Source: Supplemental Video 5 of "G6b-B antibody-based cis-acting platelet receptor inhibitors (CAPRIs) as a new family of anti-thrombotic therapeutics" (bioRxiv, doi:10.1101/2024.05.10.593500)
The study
The authors build bispecific single-chain antibody fragments (bi-scFvs) that link the platelet co-inhibitory receptor G6B to an activating receptor, either the collagen receptor GPVI or the Fc receptor CD32A. They test these, alongside fragments that bind only one receptor, in platelet assays.

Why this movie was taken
It is one of eight movies of the collagen flow assay, one per treatment, including untreated blood. Here, hirudin-anticoagulated whole blood from a healthy human donor was pre-treated for 15 min at 37°C with 0.2 µM anti-G6B scFv, which binds G6B alone, then perfused through a collagen-coated microchannel at 1,500 s-1 for 5 min at 37°C. Single panel, real-time differential interference contrast (DIC), greyscale, no fluorescent marker. The printed clock runs from 00:00 to 05:00 (min:s); 31 frames, so about 10 s apart. Scale bar 20 µm. The 'videocandy.com' text is a watermark. Flow direction is not stated.

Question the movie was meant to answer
In blood treated with the anti-G6B fragment, what do platelets do on the collagen surface under flow, when and where?

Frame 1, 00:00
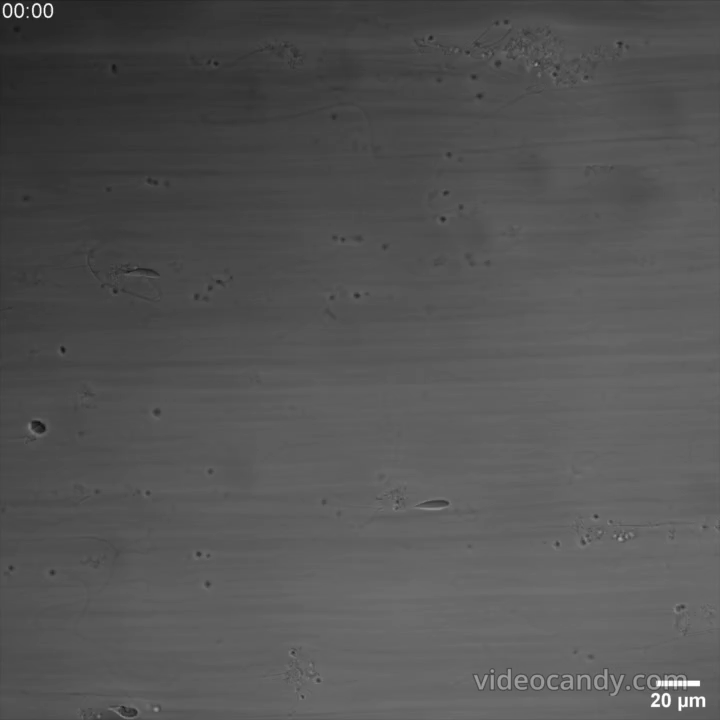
Platelets in flowing whole blood are beginning to meet immobilised collagen. At 1,500 s⁻¹, plasma von Willebrand factor normally binds the collagen and slows passing platelets through GPIb. GPVI then signals through its ITAM-bearing partner, the FcR γ-chain, while integrin α2β1 helps hold the cell. Released ADP and thromboxane A2 activate αIIbβ3, which recruits further platelets into aggregates. Hirudin blocks thrombin, so growth should depend mainly on collagen and these secondary agonists, without fibrin.

G6B opposes this pathway: its phosphorylated ITIM/ITSM motifs recruit the phosphatases Shp1 and Shp2. In other work, multivalent ligands that cluster G6B inhibited platelets while soluble single-chain ones did not (PMC6742478). The scFv binds G6B without linking it to GPVI, so the movie tests whether binding G6B alone alters adhesion or thrombus growth.

Blood is already flowing, since blurred cells streak across the field. Platelet-sized bodies of about 2–3 µm sit singly or in short rows, several along thin fibres that are probably collagen. The granular patches are probably tangled collagen with some platelets, the largest lying near one edge of the field, but no sizeable thrombus is evident. A few larger cells, probably red cells, are drawn into teardrops about 15 µm long; if their narrow ends are the tethers, flow runs left to right.

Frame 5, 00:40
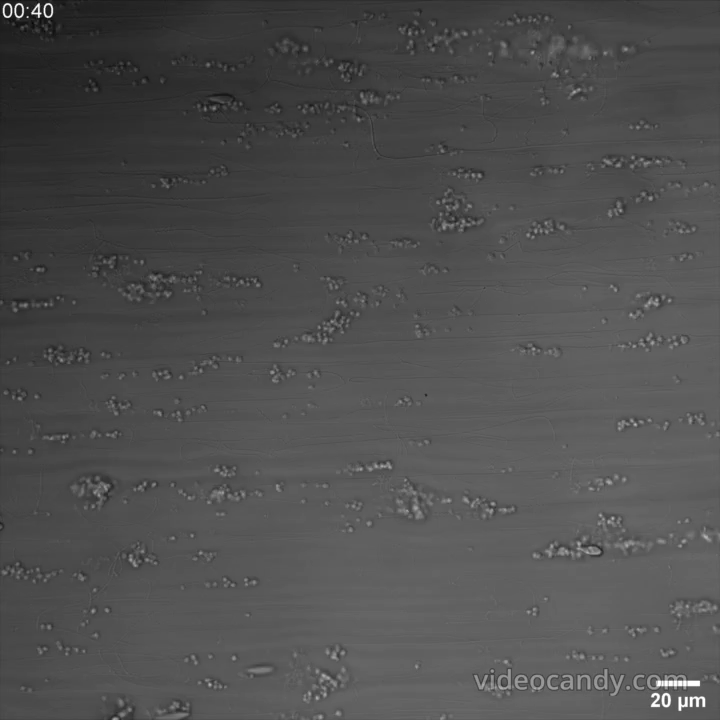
Platelets are now sticking firmly to the collagen and beginning to aggregate. At 00:10 they are mostly scattered singles and short rows. By 00:20 many sites hold small groups, and by 00:40 rows and clusters, many 10–40 µm long, are spread across the field and occupy roughly 14% of it. Sites seeded by two or three platelets gain neighbours in place, so stable capture is outpacing loss.

The sharper focus after 00:00 reveals fine fibres, supporting the collagen reading. Many rows follow the flow axis, as do many fibres, while bare surface persists between them. Between 00:20 and 00:40 isolated rows lengthen by a few micrometres at the presumed downstream end while their upstream ends barely move, probably as arriving platelets are caught beside activated ones through αIIbβ3 and released ADP and thromboxane. The large early patch is now blurred, suggesting platelets stacking above the focal plane.

The anti-G6B scFv therefore does not prevent adhesion or early aggregation; whether it changes their rate requires the untreated movie. Drawn-out red cells, some transient, seem to be caught passively.

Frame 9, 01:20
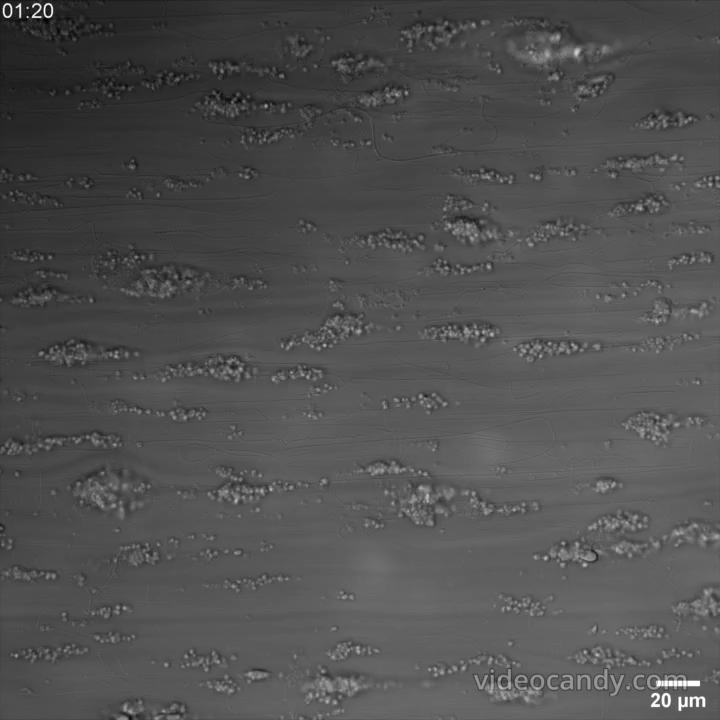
Platelet recruitment is now mainly building aggregates: scattered singles and thin rows are becoming dense, spindle-shaped clusters, many 20–45 µm long, while a few new small groups still seed bare collagen. Platelet-covered area rises from roughly 14% at 00:40 to 23%. One site shows the sequence well. A few platelets near the centre at 00:40 become a row about 35 µm long by 01:10, extending almost entirely rightward from a fixed end, then mainly thicken by 01:20. Its neighbour behaves similarly, and across the field isolated rows extend on that side while their other ends stay put, strengthening the left-to-right flow reading.

This pattern fits arriving platelets being caught beside and behind activated ones, where flow is slower and released ADP and thromboxane probably accumulate. Larger aggregates now blur at their tops, so they are also thickening into the channel. Individual platelets remain distinct at many edges, suggesting loose packing there.

Growth is uneven: collagen fibres between clusters remain largely bare, and a few groups near mid-field stay small or look flatter, probably from spreading or partial loss. With the anti-G6B scFv present, platelets thus sustain aggregation.

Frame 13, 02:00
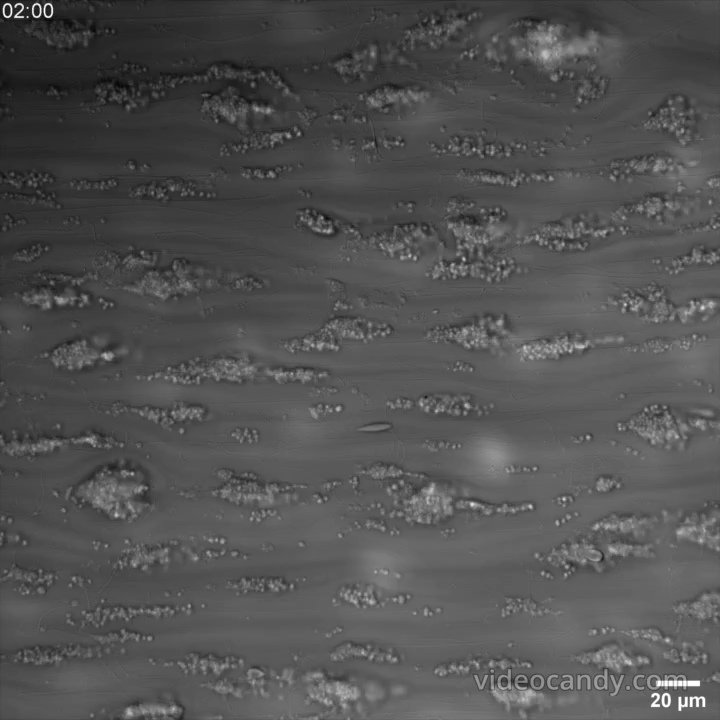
Aggregates are now growing sideways and upward and beginning to link, so captured platelets are themselves the main surface for new arrivals. A flat spindle near the downstream edge becomes a mound roughly 20 µm wide, and neighbouring clusters right of mid-field close their gaps. Many tops blur further out of focus, and streaks of passing blood curve around the largest mounds, showing that these obstruct flow. αIIbβ3 bridging by fibrinogen and VWF, sustained by ADP and thromboxane, probably drives this growth.

Seeding continues too: new short rows form on nearly bare collagen from about 01:40. At another site, four or five platelets present at 01:20 gain a smooth-edged body about 18 µm long at 01:30, most likely a red cell stretched by flow and snagged on them. Platelets then build up around it, so a trapped red cell can be incorporated into a growing aggregate.

One loose downstream tail becomes a narrower, smoother strand by 01:50 without extending, suggesting platelet packing, though a stretched red cell could contribute. No large aggregate visibly detaches, so growth remains stable with the anti-G6B scFv present.

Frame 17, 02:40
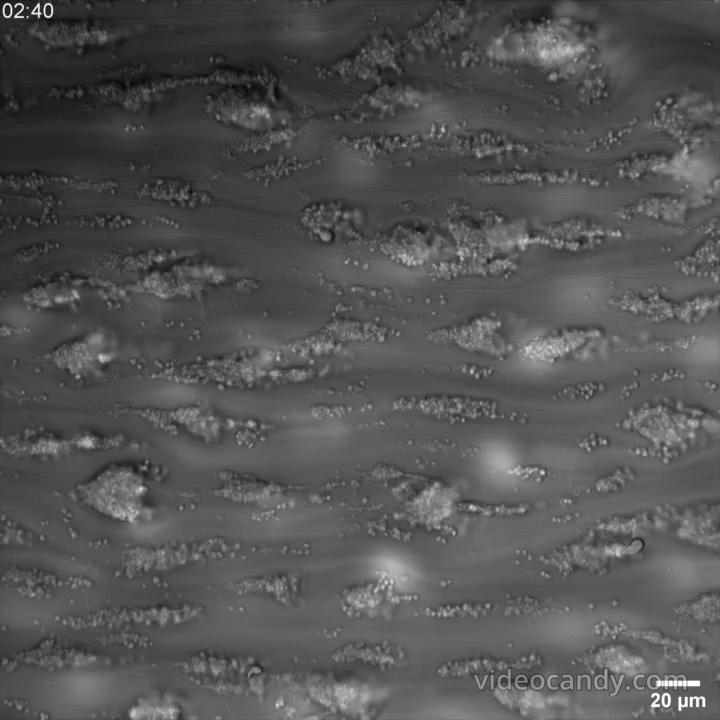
Platelet aggregates are now merging into larger thrombi as new platelets fill the gaps between neighbours. Right of mid-field, separate clusters form an almost continuous chain about 110 µm long, and two left-of-centre spindles meet at their edges. αIIbβ3 bridging probably continues to drive this.

Growth remains uneven. Near the downstream edge, the already blurred downstream end of a spindle brightens step by step from 02:10 into a bulky out-of-focus mass that joins adjacent clusters; this gradual rise fits fast stacking better than capture of one preformed clump. One large upstream mound barely widens but becomes more tapered, suggesting packing or shaping by flow, though focus contributes. Collagen seeding also continues, with sparse platelets becoming new rows.

Nearly stationary haze strengthens over two nearly bare patches, so some blur may come from aggregates on the opposite wall rather than tall thrombi here. Drawn-out red cells on bare collagen creep rightward by about 3–5 µm in 10 s and disappear within tens of seconds while neighbouring platelets stay, indicating weaker attachment and supporting left-to-right flow. No large thrombus visibly detaches, so growth remains stable with the anti-G6B scFv present.

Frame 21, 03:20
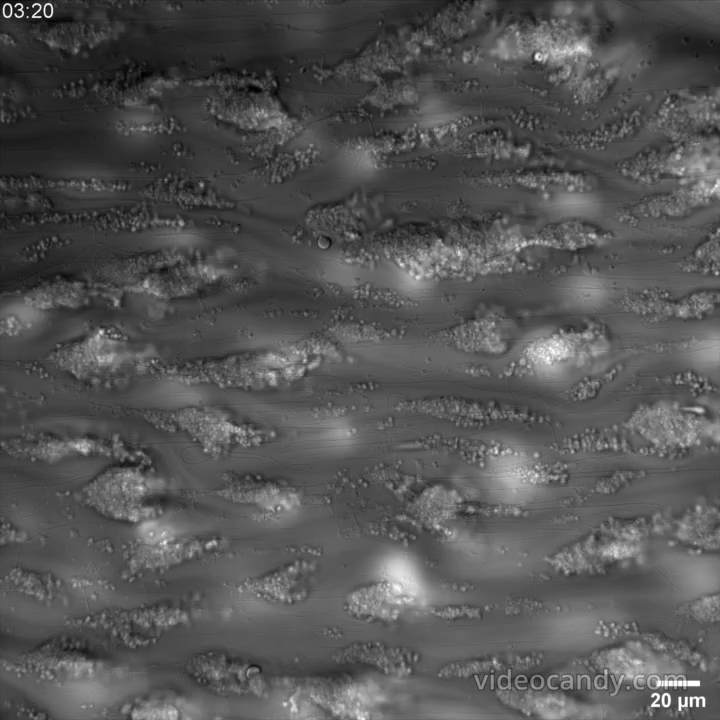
Platelet aggregates are consolidating as well as growing. The chain right of mid-field has become one dense thrombus: its gaps mostly fill by 03:00, then its interior packs until the original clusters are hard to separate. Continued capture, plus αIIbβ3-linked actomyosin contraction, probably explains this, although stacking could also hide gaps.

Collagen still recruits platelets directly. In mid-field, sparse cells become a row about 45–55 µm long that nearly joins its downstream neighbour. Near the downstream edge, a small group lengthens about 11 µm upstream but only about 2 µm downstream, where it closes on a large mound, so the downstream growth bias is not universal.

Upward growth is clearest where a focused spindle becomes a bright, blurred mass by 03:00. A nearby mid-field mound, by contrast, barely widens, so growth remains local. One red cell leaves its aggregate after 03:00 while the platelets stay; another persists. No large thrombus visibly detaches, so growth remains stable at 03:20 with the anti-G6B scFv present.

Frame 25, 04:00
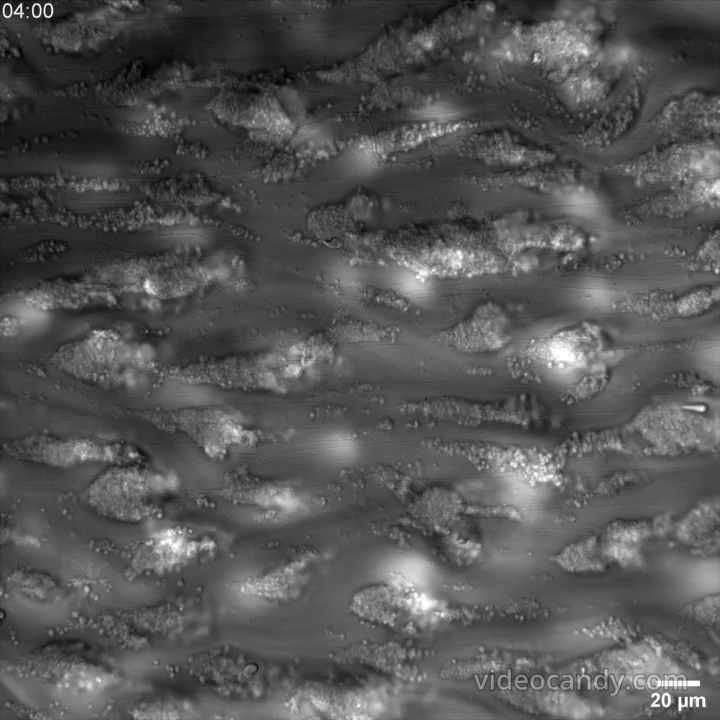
Platelet thrombi are still recruiting while existing aggregates reshape. In mid-field, arriving platelets bridge a row and its downstream neighbour by 03:40, making a dense cluster whose distinct, rounded cells suggest recent, loose packing. Platelets also build a curved lobe beside a round mound, and near the lower edge a thrombus thickens downstream toward a lengthening row. This favours capture in slower flow beside and behind thrombi, probably through αIIbβ3. Spread over the surface is slowing, however: platelet-covered area rises only from roughly 47% to 50% in these 40 s.

The large chain's tapered downstream tail becomes about 10 µm shorter, thicker and blunter, and a spindle nearer the lower downstream edge becomes notched into two lobes. Actomyosin contraction pulling on αIIbβ3 links could do this, although flow may fold loose ends upward; another row's tip also rises into blurred ridges.

Sparse platelets upstream of the round mound mostly hold their places, so even weakly clustered cells resist this shear. No large thrombus visibly detaches, so growth and retention remain largely stable at 04:00 with the anti-G6B scFv present.

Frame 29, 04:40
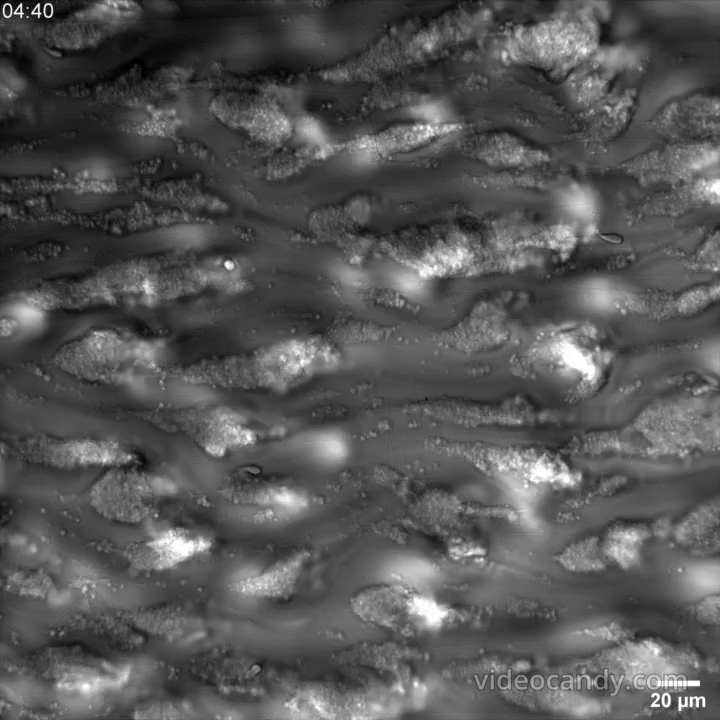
Platelet thrombi are now compacting more than they spread: the area they cover stays near 50% between 04:00 and 04:40 while many change shape, though late blur makes that area approximate. The mid-field cluster of distinct, rounded cells tightens over the 40 s into a blurred, brighter ridge at its downstream end, whose tip advances about 10 µm as loose platelets just beyond it are gathered in, and a small lobe beside the bright mound farther right is absorbed into it. Actomyosin contraction through αIIbβ3 probably pulls these loose platelets together, although upward stacking also hides cell outlines.

Weakly held material is also leaving or being drawn in. The curved lobe beside the round mound shrinks abruptly between 04:10 and 04:20, leaving a small remnant with a stretched body, probably a trapped red cell; partial detachment or folding could explain this. Near the lower edge, the mound's downstream tip brightens while its link to the neighbouring row thins, leaving a platelet island.

A looped red cell caught at the large chain's downstream tip by 04:30 supports left-to-right flow; another, on the downstream mound, leaves by 04:40. The main thrombi remain anchored, so retention stays stable with the anti-G6B scFv present.

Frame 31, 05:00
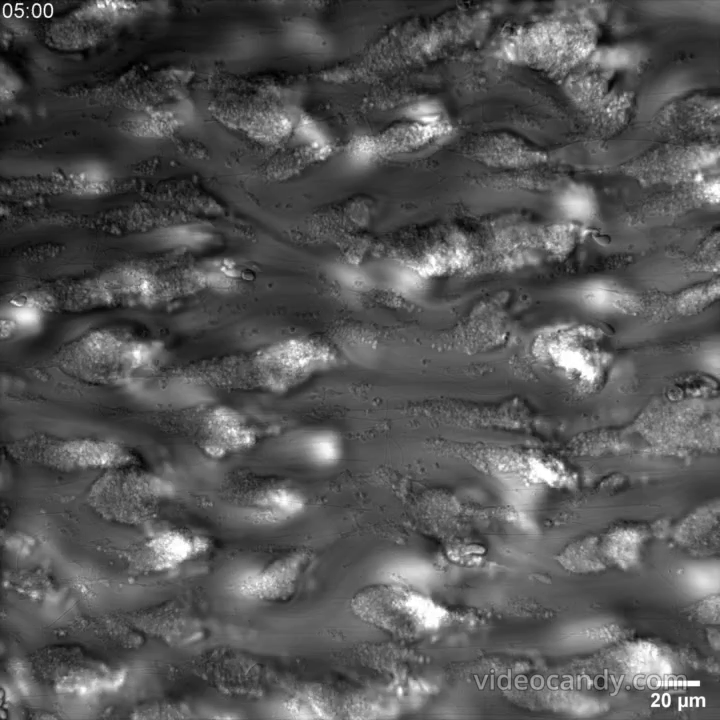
Platelet thrombi change shape locally in the final 20 s, and several seem to tighten. The bright mound right of mid-field draws its ragged upstream margin into a sharper, rounded edge between 04:50 and 05:00. Below the large upper-right thrombus, loose lobes become one denser lobe, and a spindle left of it loses its pointed downstream tip as a ridge brightens above. Actomyosin contraction through αIIbβ3 probably pulls these platelets together, with flow folding loose ends. A focal shift at 04:50 turns many surface platelets from bright to dark, so brightness and sharper edges that first appear then are weak evidence of growth or tightening.

Red cells keep exchanging: two leave lower thrombi by 04:50, others catch at the downstream end of a left-hand row, and the looped one at the large chain's tip stays. This again suggests passive, weaker trapping.

No large thrombus visibly detaches. Over five minutes, platelets in blood treated with the anti-G6B scFv adhere within seconds, build downstream-biased aggregates, merge and compact. Whether the scFv modestly speeds or slows this requires comparison with untreated blood over repeated runs.

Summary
Platelets in flowing blood adhere to collagen, activate and capture more platelets. From other work, VWF–GPIb slows them, GPVI and α2β1 activate and hold them, and ADP, thromboxane and αIIbβ3 build aggregates; hirudin blocks thrombin. G6B normally restrains GPVI signalling through Shp1/Shp2.

At 00:00 the collagen carries mostly single platelets and short rows, with a few granular patches. By 00:40 firm rows and clusters occupy roughly 14% of the field, and by 01:20 many are spindles 20–45 µm long. Their upstream ends stay fixed while they extend downstream, in the direction that loosely held red cells creep. From about 02:00 they widen, rise out of focus and deflect passing blood. By 02:40 neighbours merge, including a chain about 110 µm long that becomes one dense thrombus by 03:20, while new rows still form on barer collagen. Covered area then levels off near 50% at 04:00. From 04:00 to 05:00 several thrombi tighten and lose loose tails or lobes, probably through actomyosin contraction, with packing and folding by flow also possible. Some loose material is lost or drawn in, but no large thrombus visibly detaches.

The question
In blood treated with the anti-G6B scFv, platelets adhere within seconds, form stable aggregates within about a minute, and build large thrombi by 05:00. They start at scattered collagen sites, then grow beside, behind and on top of captured platelets, leaving strips of collagen sparsely covered. Frames 00:00 to 01:20 show seeding and early growth, 02:40 merging, and 04:00 to 04:40 compaction and retention; a focal shift weakens the last two frames.

The untreated movie of the same set shows the same sequence, including late red-cell trapping. Its platelet-covered area is roughly 20%, 46% and 55% at 00:40, 02:00 and 04:00, against 14%, 32% and 50% here; the anti-CD32A scFv movie gives about 16%, 34% and 53%. So the scFv does not block thrombus formation and shows no sign of boosting it. The lower early cover cannot be called inhibition from one field each, with different lighting and collagen. A weak effect would fit other work in which clustering G6B inhibits platelets but soluble single-chain ligands do not (PMC6742478). The movie does not show receptor occupancy or signalling, and late blur limits estimates of height and volume.

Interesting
1. Late thrombi lose tails and lobes and gain rounded edges (from about 03:40) despite hirudin. Platelets may contract without thrombin or fibrin. Moderately sure of compaction, less of its cause, since flow, stacking and focus contribute. In other work, low-dose blebbistatin abolished thrombus contraction but not build-up (discussed in PMC10877441). Test: confocal volume and packing density with blebbistatin or αIIbβ3 blockade.

2. Single platelets and small groups persist between large thrombi at 05:00. They may be weakly activated, newly arrived, or starved of recruits by neighbouring thrombi. Sure they are present, unsure why. Test: track individual platelets with calcium dye, P-selectin and active-αIIbβ3 labels, alongside labelled collagen.

3. Red cells, some drawn out or looped, catch on bare collagen, at thrombus edges and at downstream tips. On bare collagen some creep downstream 3–5 µm in 10 s and then vanish, and several leave thrombi while the platelets stay. One caught at 01:30 was built into an aggregate. This suggests weak, passive trapping, also seen in untreated blood, though specific adhesion is possible. Fairly sure of the turnover; cell identity rests on shape and size. Test: label red cells and measure residence times across shear rates, with and without adhesion blockers.

